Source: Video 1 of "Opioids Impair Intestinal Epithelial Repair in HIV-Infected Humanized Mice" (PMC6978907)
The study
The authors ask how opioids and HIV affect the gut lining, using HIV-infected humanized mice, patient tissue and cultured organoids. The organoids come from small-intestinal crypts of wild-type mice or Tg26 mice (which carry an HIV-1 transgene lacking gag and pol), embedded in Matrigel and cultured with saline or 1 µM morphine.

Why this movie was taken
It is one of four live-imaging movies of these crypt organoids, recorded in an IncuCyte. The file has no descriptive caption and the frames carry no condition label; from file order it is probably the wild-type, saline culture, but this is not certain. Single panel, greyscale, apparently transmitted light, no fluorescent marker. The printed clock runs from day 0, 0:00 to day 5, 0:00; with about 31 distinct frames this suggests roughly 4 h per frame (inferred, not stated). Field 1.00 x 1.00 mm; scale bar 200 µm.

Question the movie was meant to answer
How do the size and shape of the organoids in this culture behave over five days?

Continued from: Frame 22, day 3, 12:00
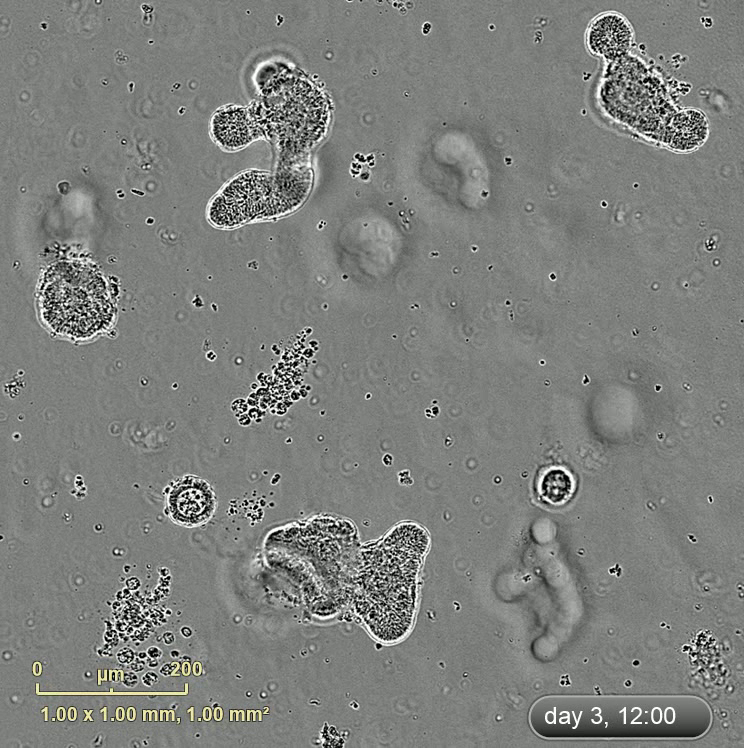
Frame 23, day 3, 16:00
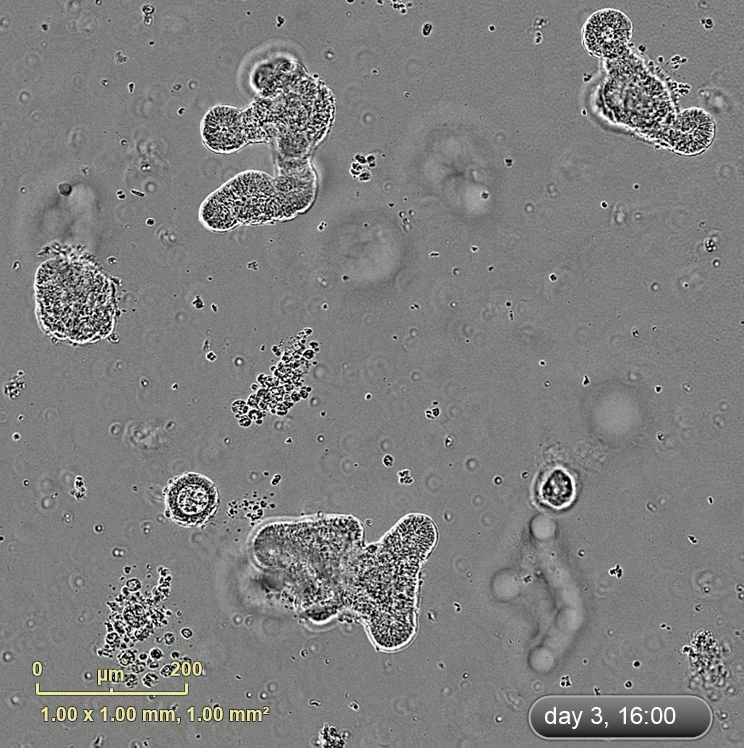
The organoids are extending existing crypt-like buds, with most growth at their tips. In the upper organoid, the flank lobe moves about 10 µm outward on a thick stalk that now runs without a break into the body, and its striping radiates around its own centre. This confirms it as a true bud. The lower finger also gains about 10 µm.

The largest organoid's right lobe lengthens from about 165 to 180 µm, and its upper end narrows into a rounded finger, strengthening the upward-bud reading. Division of crypt progenitors probably supplies the cells while the neck wall holds its calibre. Its left lobe now has a smooth, protruding upper end, perhaps another bud, though focus may have revealed it.

The upper-right organoid's knobs enlarge slightly and show radial walls of tall cells. The left body and the small cyst barely grow and stay unbudded. The deeper organoid at right lengthens further: its end knobs are now about 180 µm apart, so budding is not confined to the focal plane.

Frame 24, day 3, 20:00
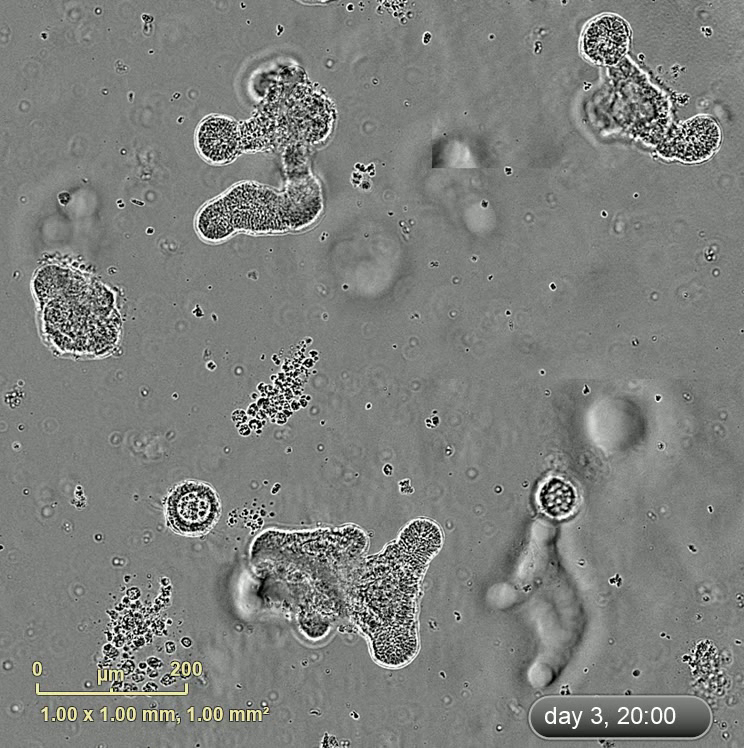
The organoids keep elongating at their crypt-like ends, and the left body, which had lagged as a simple sphere, now begins to break symmetry. A curved cleft and an indented flank set off a lobe at its upper end while the whole body widens by roughly 10%. This is probably its first bud, with local division and tightening of the wall at the cleft, but the cleft needs to persist.

In the largest organoid, the right lobe lengthens from about 180 to nearly 200 µm and extends at both rounded ends, where radial striping shows tall cells facing inward. The small knob under its left lobe pushes farther out and is now clearly outlined, which favours another bud. The upper-right organoid's knobs push outward on narrower stalks, as does the upper organoid's flank bud, consistent with continued neck constriction.

The small cyst remains unbudded at a little over 70 µm, and its lumen still holds distinct round granules, probably shed cells. The deeper organoid at right spreads its end knobs to nearly 200 µm apart, so its branches are still extending too.

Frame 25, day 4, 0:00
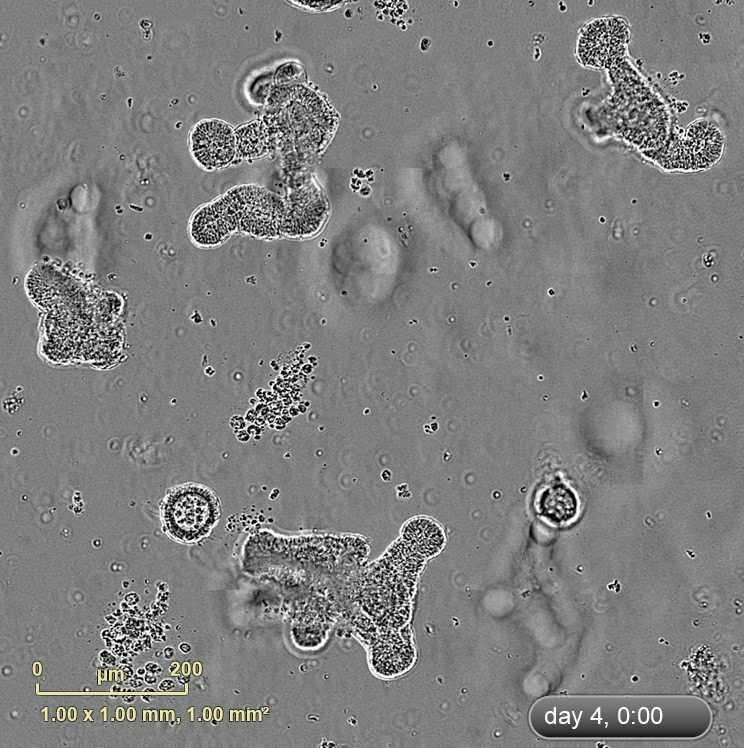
The organoids are separating their crypt-like ends from the bodies that carry them, and neck formation now keeps pace with growth. In the largest organoid, the right lobe lengthens from about 200 to 215–220 µm. Notches appear on both sides of its lower end, turning a broad tip into a waisted bud, while the upper bud rounds above its own neck. Division in the tips combined with contraction of the neck epithelium could produce this. The knob under its left lobe persists and extends, so it is probably a true bud.

The left body's cleft also persists: its upper lobe pushes outward behind a deeper notch, confirming the first bud, and a smaller knob at the opposite shoulder may be a second.

In the upper organoid, the flank bud rounds up to about 60 µm, its stalk swells between two constrictions, and a second small knob stands out beside the top bud. A blurred bulge on the upper-right organoid's free flank is drawing out, perhaps its third bud. The thick-walled cyst widens from about 75 to 80 µm around its granule-filled lumen, still unbudded. The deeper organoid at right keeps extending, with end knobs about 205 µm apart, and another deep body has drawn out a rounded tip.

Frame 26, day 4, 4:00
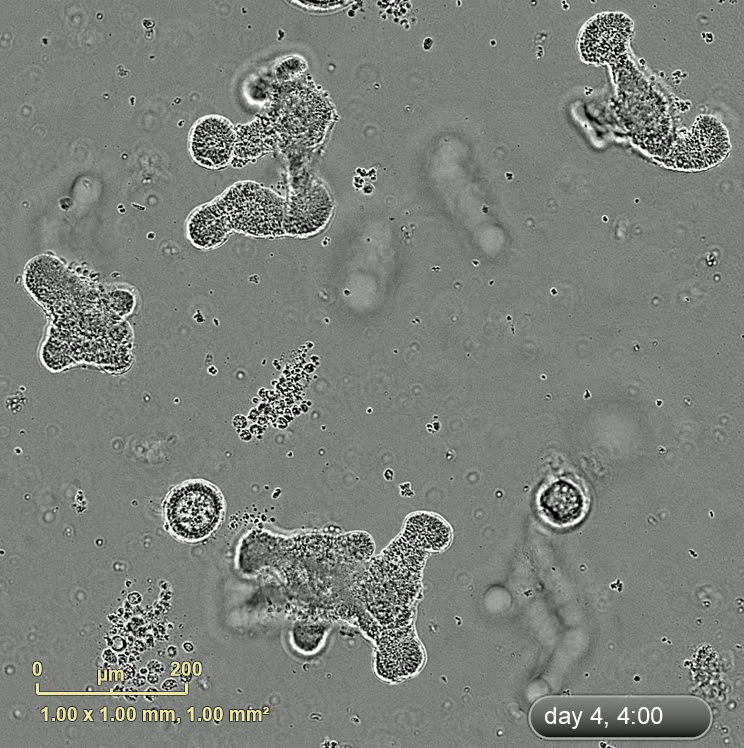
The left body, slowest to bud, has now become a multi-crypt organoid. Its upper lobe reaches farther out and the shoulder knob rounds up behind a waist, confirming it as a second bud. The base indents between two rounded corners, probably further buds, as the whole body grows from about 140 to 160 µm tall. Several buds emerging close together suggest that progenitor domains formed while it still looked spherical, with local division and wall bending now making them visible.

In the largest organoid, both end buds of the right lobe swell by roughly 10% while its length increases only slightly, so growth is filling out existing crypts. The left lobe's near end also becomes a rounded knob, probably a bud. The upper organoid's flank bud widens to about 65 µm. The upper-right organoid's knobs broaden on their necks, and the bulge on its free flank extends into a distinct arm at another depth, supporting a third bud.

The thick-walled cyst barely grows and stays unbudded around its granule-filled lumen. A second deep, blurred organoid now shows a rounded end knob, so budding is spreading among fragments outside the focal plane as well.

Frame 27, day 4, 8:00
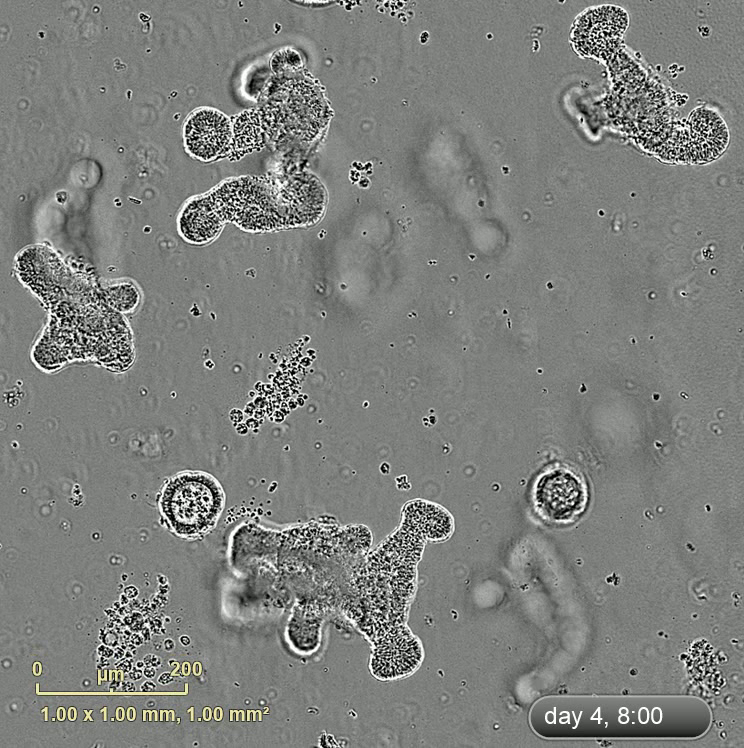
The organoids are lengthening their established crypts, with the left body changing fastest. All four of its corners move outward: the upper lobe and shoulder knob by roughly 10–15 µm, the two basal corners by a little less, while the base between them stays behind and hollows further. That confirms the basal corners as buds. Growth confined to the corners fits division in crypt-like tips while the epithelium between them probably stays contracted or divides more slowly.

In the largest organoid, the knob under the left lobe becomes a finger with a cleft beside it. The right lobe lengthens by about 5%, to roughly 240 µm, mainly as its upper bud extends and bends outward. The upper organoid's lower finger gains about 8 µm behind a sharper neck, but its flank bud stays near 65 µm.

The thick-walled cyst widens by about 5 µm, to roughly 85 µm, without budding; fluid secretion may be inflating it, although added wall cells could do the same.

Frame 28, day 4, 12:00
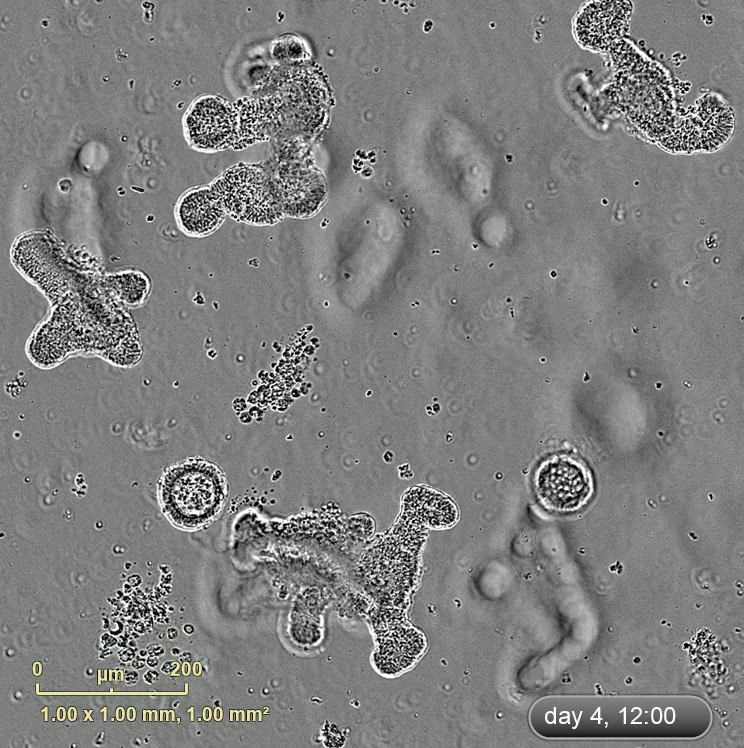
The organoids keep drawing out crypts from a lagging centre, most strikingly in the left body, where all four buds move another 8–12 µm outward once the whole-field drift is discounted. The flank between its shoulder knob and nearest basal corner now narrows, turning that corner into a distinct lobe. A dark line runs diagonally from the upper lobe into the centre, probably a narrow shared lumen between facing apical surfaces. This fits continued division in the tips, with slower growth or contraction between them.

The upper organoid begins to change differently: the stalk joining its body to the lower lobe thickens, and the gap between its flank arm and lower finger narrows from about 27 to 20 µm. Central tissue is probably expanding into the neck, while the flank bud itself widens past 70 µm.

The largest organoid's right lobe reaches about 250 µm, extending mainly at its lower bud; blur in its left lobe is partly focal. The thick-walled cyst stays granule-filled and unbudded but widens again, to about 90 µm.

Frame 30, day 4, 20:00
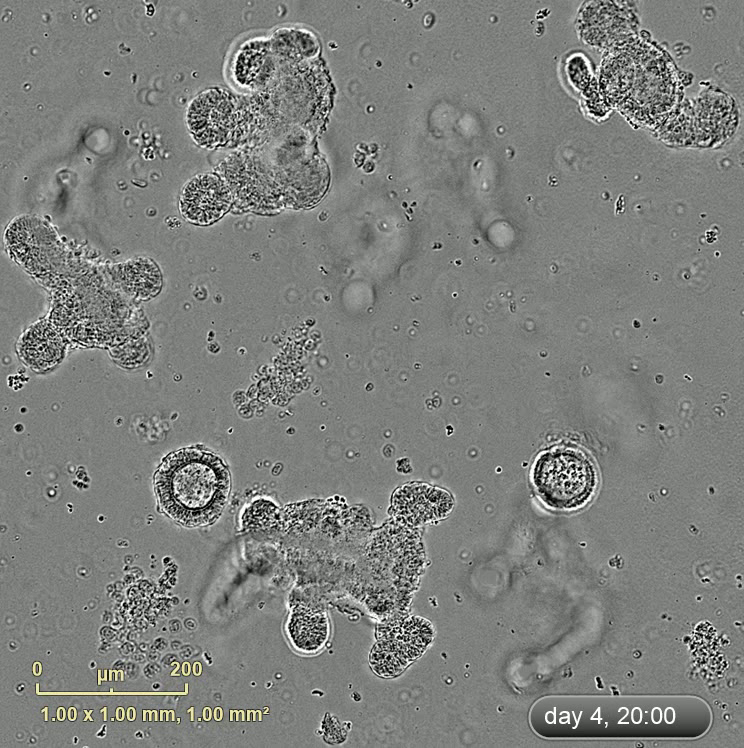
The organoids seem to be moving from extending crypts to reshaping their ends and necks. In the largest organoid, the lower bud of the right lobe broadens by 16:00, then a side notch and internal line divide it into two lobes by 20:00. This may be crypt fission. In mouse intestine, fission starts where a cluster of Lgr5+ cells separates two Paneth-rich domains, and fission-like branching also occurs in organoids (PMC4922642). The upper bud instead widens across its stalk, from about 75 to 85 µm, without a cleft. A blurred finger also reaches some 25 µm farther from the left lobe, apparently a bud at another depth.

In the upper organoid, the stalk between body and lower lobe broadens until the two run together, and the gap between the flank arm and lower finger closes from about 20 µm to almost nothing. Expansion of the central epithelium or its lumen probably absorbs the neck.

The left body's shoulder knob pushes outward and rounds up, and its basal lobes become rounder behind waists, consistent with continued tip growth and neck constriction.

The cyst beside the largest organoid widens steadily, from about 92 to 103 µm, around an open lumen. Its radially striped wall fits tall polarised cells, so fluid-driven expansion without budding looks likelier than before.

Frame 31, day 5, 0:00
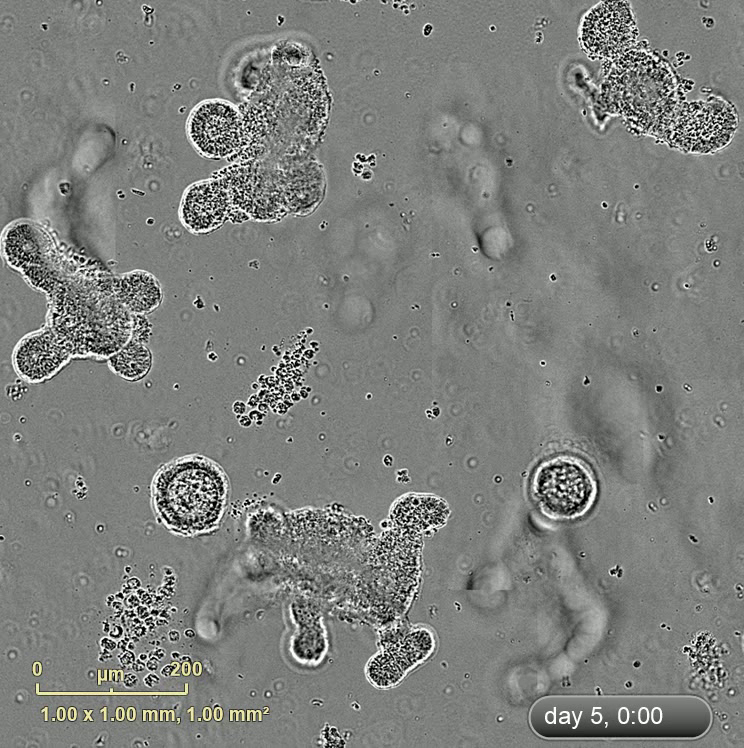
Crypt shaping continues at the bud ends with little overall enlargement, and the likely fission event holds up. In the largest organoid, the right lobe's lower bud keeps its two rounded lobes, and the outer one now projects farther beyond a deeper cleft. This strengthens the crypt-fission reading, although niche cells cannot be identified and refocusing sharpens the edges. The upper bud keeps its broad head with no cleft, so a similar split there is unsupported.

The upper organoid's flank arm and lower finger now lie side by side on one broad body, so its former stalk has not reopened. The left body's upper lobe moves outward by only about 5 µm after field drift is discounted. A small knob between its shoulder and basal lobes is clearer, perhaps a fifth bud, but its faint earlier outline prevents dating it.

The thick-walled cyst stays near 102 µm, so its inflation has paused; its blurred inner edge is probably focal. By day 5, this culture has produced branched, multi-crypt organoids alongside unbudded cysts and unrecovered cell heaps, showing that survival and budding vary widely between starting fragments.

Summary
Intestinal crypt fragments in Matrigel probably rebuilt a polarised epithelium, then patterned it into crypt-like buds. In such organoids generally, Lgr5+ stem cells beside Paneth cells supply new cells, while actomyosin-driven apical constriction and luminal fluid shape the tissue (PMC11999871). No marker here identifies these cells.

Survivors sealed into smooth-edged bodies during day 0 and left loose, probably dead, cells outside. They elongated and organised striped walls on days 1–2. One small cluster crawled about 135 µm by 12 h, turned back about 40 µm, stopped by 20 h, then formed a cyst. Budding became clear from day 2, 12:00 and quickened during day 3. Organoids at other depths budded too: the end knobs of one spread from about 145 to 205 µm apart between day 3, 8:00 and day 4, 0:00. The left body stayed spherical until day 3, 20:00, then gained four buds by day 4, 8:00. On day 4, end buds lengthened and rounded; one split into two lobes by 20:00, possibly by crypt fission.

By day 5 multi-bud organoids lay beside unbudded cysts and cell heaps that never resealed. Some necks had shortened as central bodies broadened, so late shaping was not only neck constriction.

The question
The surviving organoids grew and changed from simple, round bodies to branched ones. The largest went from about 95 to 270 µm across, with most of that gain by day 4, 0:00. The left body spanned about 70 µm at day 2, 4:00 and 215 µm at day 5. The frames at day 0, 0:00, day 3, 4:00, day 4, 0:00 and day 5, 0:00 show this best.

The movie answers clearly for the in-focus organoids, but only partly for the whole culture: few are measurable, focus drifts, and several lie at other depths. Healthy budding suits an untreated culture but cannot identify the condition. The paper's three other films also mix cysts and budded organoids, mostly with shorter buds, but none carries a condition label and each is one field, so no effect of HIV or morphine can be read from them.

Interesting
First, the migrated cluster became a thick-walled cyst that grew to about 102 µm without budding, and a granule-filled sphere at right reached 80–85 µm. They may lack Paneth cells or symmetry-breaking signals, or simply be late. The lack of visible buds is clear; the cause is a guess. Lysozyme and DLL1 staining, a live Lgr5 reporter and longer imaging would test it.

Second, neck regions shortened or merged into the body in the upper and upper-right organoids between days 4 and 5. In the upper one, the gap between two bud-bearing arms closed from about 33 to 5 µm. Lumen swelling could stretch the body and absorb necks, but organoid crypts that have already budded largely resist lumen inflation (PMC11999871), so growth of the central epithelium is at least as likely. I am moderately sure of the shape change, since focus blurs some edges. Three-dimensional imaging with a CFTR inhibitor or forskolin would test fluid's role.

Third, the largest organoid's lower bud split and stayed split to day 5. Crypt fission is plausible, since fission-like branching is known in mouse organoids (PMC4922642), but folding is possible. Tracking Lgr5+ and Paneth cells through the split would distinguish them.

